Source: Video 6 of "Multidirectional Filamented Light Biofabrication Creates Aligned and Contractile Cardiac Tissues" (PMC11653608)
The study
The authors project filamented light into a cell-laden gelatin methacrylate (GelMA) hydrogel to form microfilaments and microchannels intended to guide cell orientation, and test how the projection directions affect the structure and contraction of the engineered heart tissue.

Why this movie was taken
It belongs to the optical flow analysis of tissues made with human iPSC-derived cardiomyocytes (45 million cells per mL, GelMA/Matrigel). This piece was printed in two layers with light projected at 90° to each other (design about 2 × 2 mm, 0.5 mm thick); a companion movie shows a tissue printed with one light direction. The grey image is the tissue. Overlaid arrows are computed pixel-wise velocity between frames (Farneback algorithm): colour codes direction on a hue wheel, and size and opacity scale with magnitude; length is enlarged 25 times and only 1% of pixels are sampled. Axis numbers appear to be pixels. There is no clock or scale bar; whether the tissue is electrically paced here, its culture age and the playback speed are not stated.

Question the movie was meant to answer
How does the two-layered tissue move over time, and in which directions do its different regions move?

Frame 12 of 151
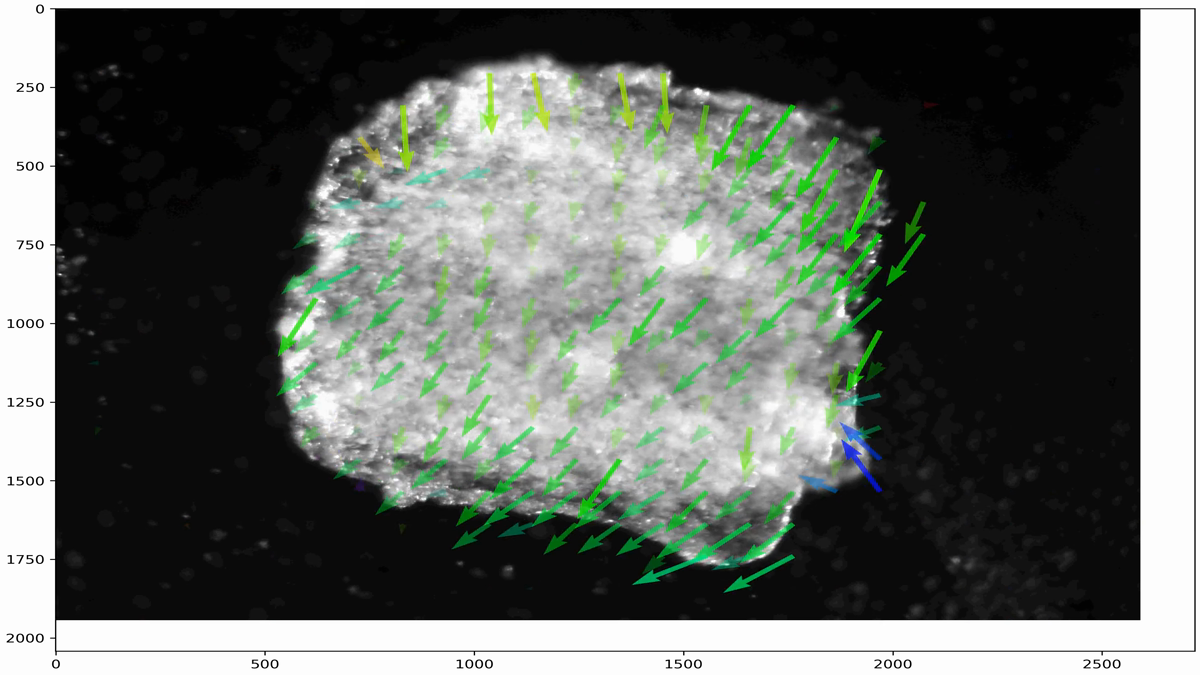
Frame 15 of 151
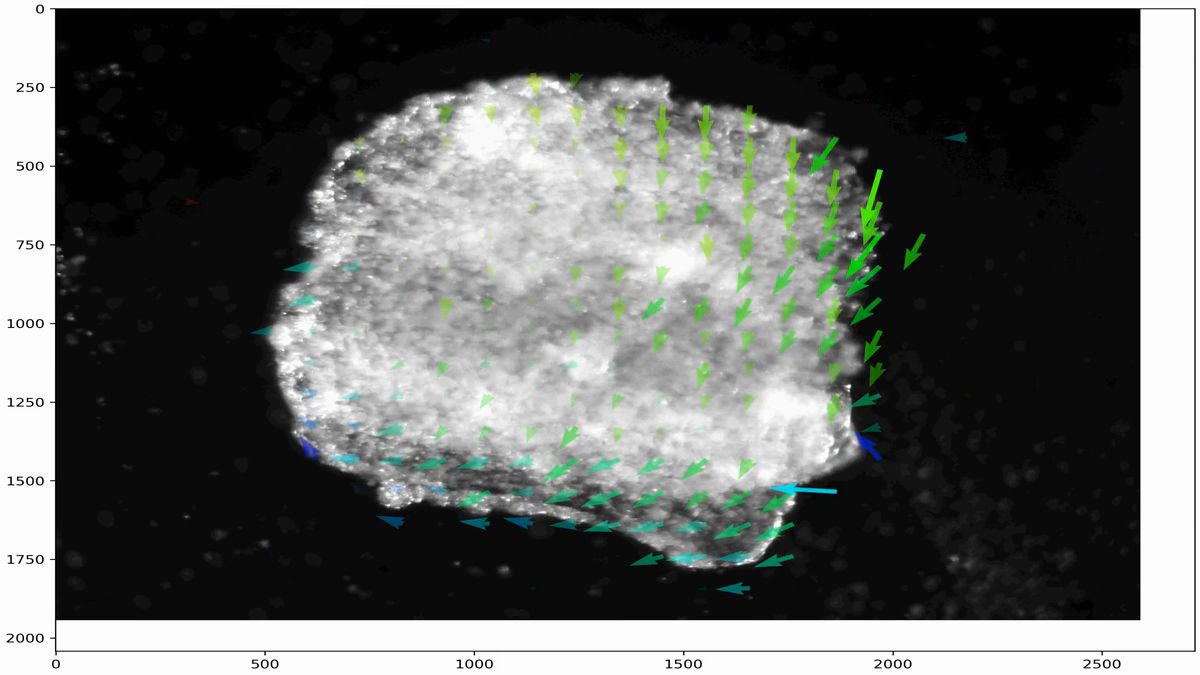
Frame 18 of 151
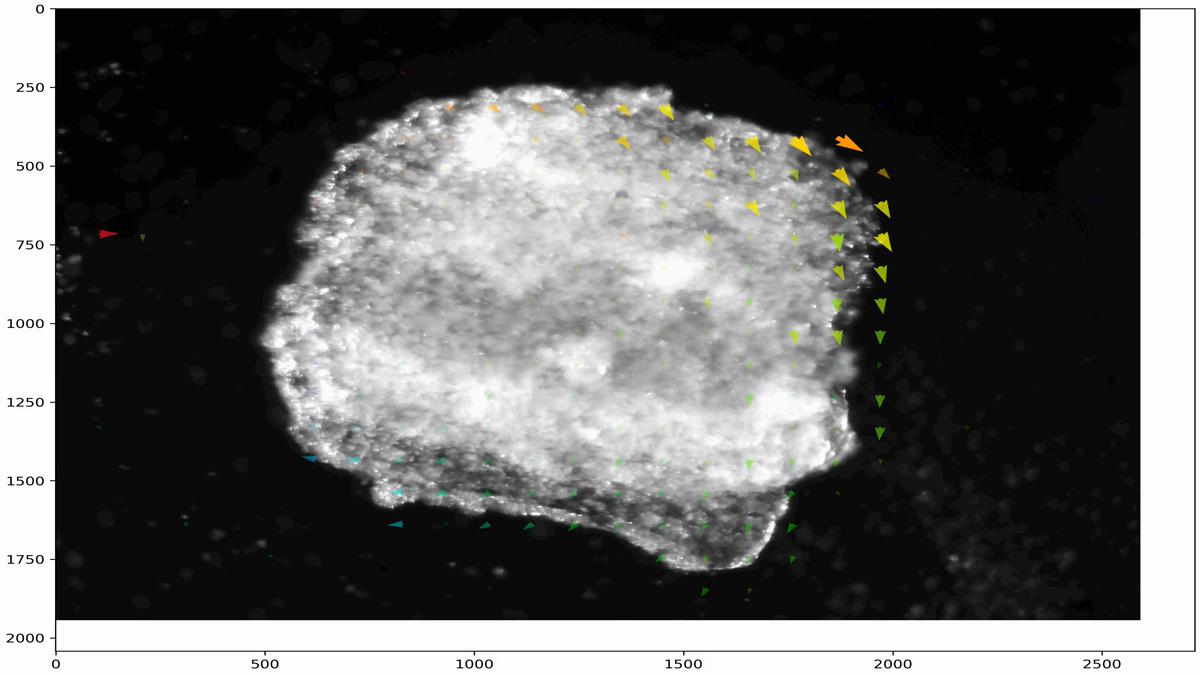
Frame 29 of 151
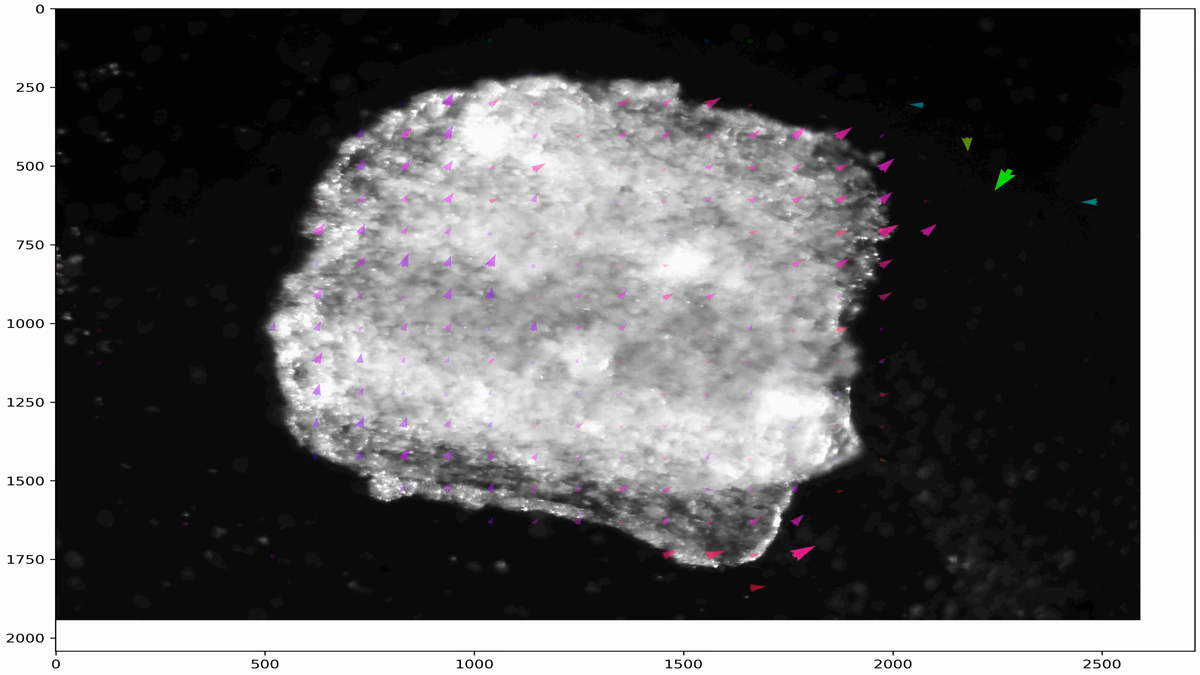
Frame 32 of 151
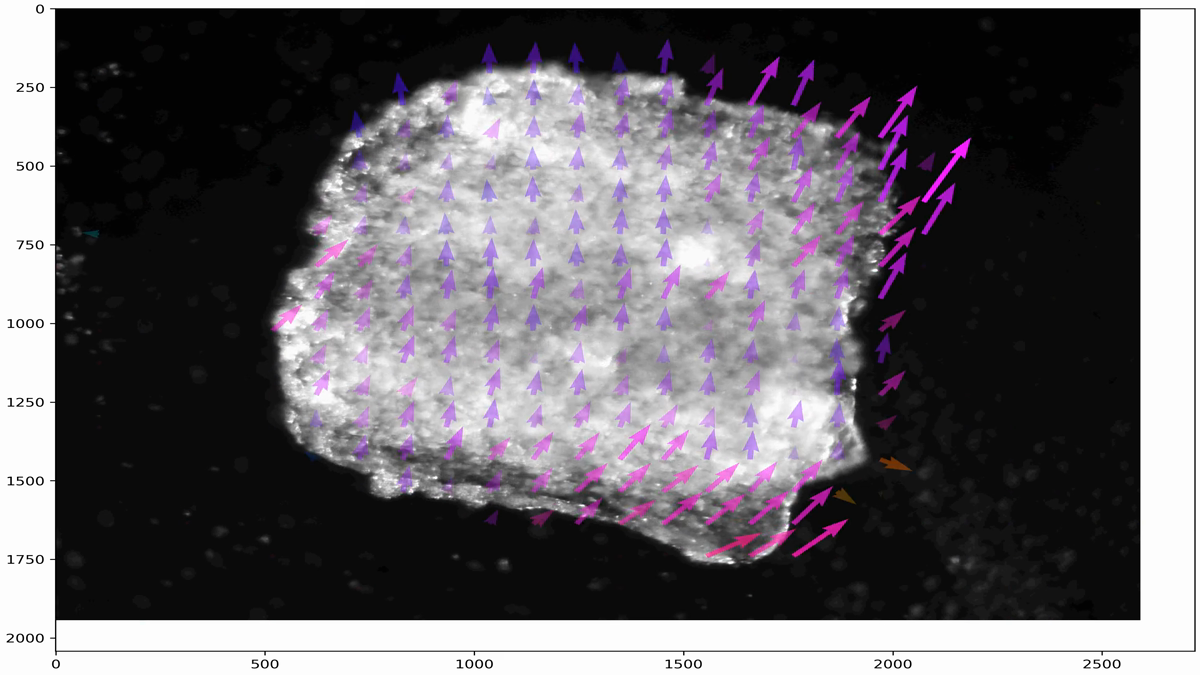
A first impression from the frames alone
Sideways and lengthwise motion are timed differently in the two beats. Seen: with the 75-frame offset between beats, the lengthwise pull and the start of fast recoil line up (flap at 29 and 104, whole slab at 32 and 107), but the sideways component does not. In beat 1 the pull is already down-left at 12-13 and ends downward to down-right at the upper right at 18. In beat 2 it is down or down-right at 86-87, becomes left at 89-91 and then stops. In recoil, the turn to up-left is clear at 35, while at 110 the slab still moves up or up-right. Inference: the sideways part appears to lag in beat 2, so the two axes can separate from beat to beat. Crossed layers activated with a variable delay would allow this, but a changed contact with the dish, a different activation site or sub-frame sampling could also do it.

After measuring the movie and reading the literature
First heartbeat contracts in a different order
In one printed patch of human heart cells, the first of ten recorded beats tightened at two opposite corners almost together, whereas in the other nine the lower-left corner tightened before the upper-right, so the sideways pull came early in that one beat; the cause was not recorded.

What cannot be shown comes first. No calcium or voltage was recorded in these beats, so the cause is untested. The finding rests on one unusual beat out of ten, in one tissue, and that beat is the first filmed. The matched-frame recoil comparison does not stand: S6 gives 75 frames to an interval that S4 gives about 67, with at least one step spanning several S4 frames.

What is seen: the patch does not contract in the same order in every beat. The first reader compared two beats and thought the sideways part lagged in the second. The longer recording of the same event (S4) shows the reverse: the first beat is unusual and the other nine are alike. In 9 of 10 beats the slab first moves right; in beat 1 it does not. After removing translation and rotation, and comparing strain with strain so that frame timing drops out, horizontal shortening is 73% complete in beat 1 when vertical shortening is at a quarter, against 25-41% in the other nine. The upper-right corner follows the lower-left by 1.3-2.1 frames in nine beats but by 0.2 in beat 1. These delays are near the two-frame sampling step, and the separation is weaker at half maximum and with one alternative tracker setting (0.90 against 1.69-1.99). S6, read at every frame, agrees (0.42 against 2.10 at 25%).

The simplest reading is a different or extra activation site in that beat, about even odds. Rest shape before beat 1 matches later rests, so a different starting posture is less likely. Against it, contraction order in stem-cell heart sheets need not follow electrical order, and bending out of the image plane remains possible.

The crossed-layer idea gains no support. The lag between axes is nearly fixed in nine beats. In the single-direction control, onset delay between top and middle also varies over 24 beats (SD 1.6 frames), while middle to bottom stays fixed (SD 0.18), so variable regional timing does not need two layers.

The paper reports twisting, with no per-beat order in the parts read. Its Figures 1D and 5B show, by eye, the onset pattern of the unusual beat, which has about twice the initial rotation of beat 2. That is a caution about choosing one frame to represent twisting. Dependence of contraction direction on pacing site and shifting activation sites are already known. This is a real, single instance of a familiar behaviour. Calcium recorded together with motion over many beats, with pacing at each corner, would settle its cause.

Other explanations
(a) Same electrical path, but changed local mechanical delay or calcium loading in beat 1 (about 17%). For: PMC7511828 reports that contraction starts at multiple sites despite one-way excitation. Against: no direct evidence here; untested.
(b) Layer-specific delay, the first reader's main idea (about 8%). For: exx leads eyy in beat 1 after rigid-body removal. Against: half-maximum lag is nearly fixed in 9 of 10 beats; the change is corner against corner; regional delays vary also in the single-direction tissue. A projected movie cannot separate layers, so this is not excluded.
(c) Dish contact, fold or out-of-plane bending (about 15%). For: the slab creeps about 73 px upward over nine beats (400-px-wide frame) and brightens in contraction. Rest shifts of the two corners are small but opposite in sign. Against: rest shape is similar, and creep continues while beats 2-10 keep one pattern.
(d) Frame timing (about 6% for onset; likely for the recoil claim). Against: the timing-free strain path differs 1 vs 9, and S4 agrees with S6.
(e) Tracking or arrow artefact (about 4%). For: the gap shrinks with one tracker setting. Against: S4 has no arrows and all three settings keep the order.

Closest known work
PMC7511828 (passages opened), nearest: hiPSC-CM sheets, field potential plus motion vectors. Same: regional order and direction of contraction depend on where activation starts (they vary with pacing site), and contraction can start at several sites. Differs: monolayers, order changed by imposed pacing, electrical data available.
PMC4452796 (passages opened): rat monolayers, activation sites change within 30 s (1.3 sites on glass, 2.8 on PDMS). Differs: calcium only, 2-D.
PMC9135279 (passages opened): detects pacemaker translocations across beats in hESC-CM arrays. Differs: electrical, 2-D.
PMC11653608 (opened): same movies; reports twisting only.
Left as new: one instance (1 of 10 beats, one tissue) of an unprompted change in mechanical order in a printed crossed-layer patch, and that the published frame appears by eye to come from it.

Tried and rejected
Fixed 75-frame alignment of S6 beats: S6 time is uneven. Quadrant calcium order in S8: about 6.6 frames per beat, motion and brightness overshoot, not shown to be the same piece; the upper right is lowest in early-phase beats 40, 53, 66, but in 34, 166 and 186 it is about equal to or above the upper left, so no claim in either direction. Area-strain maps: too uneven to show an origin. Regional eyy half-times fail in several S4 beats. S4 end-of-beat strain does not close (eyy to about -0.02), so amplitudes are not compared. S3 whole-slab exx-eyy lag (median -0.6, SD 0.9; one beat undefined) is noisy and not used. First full-resolution flow run failed for memory.

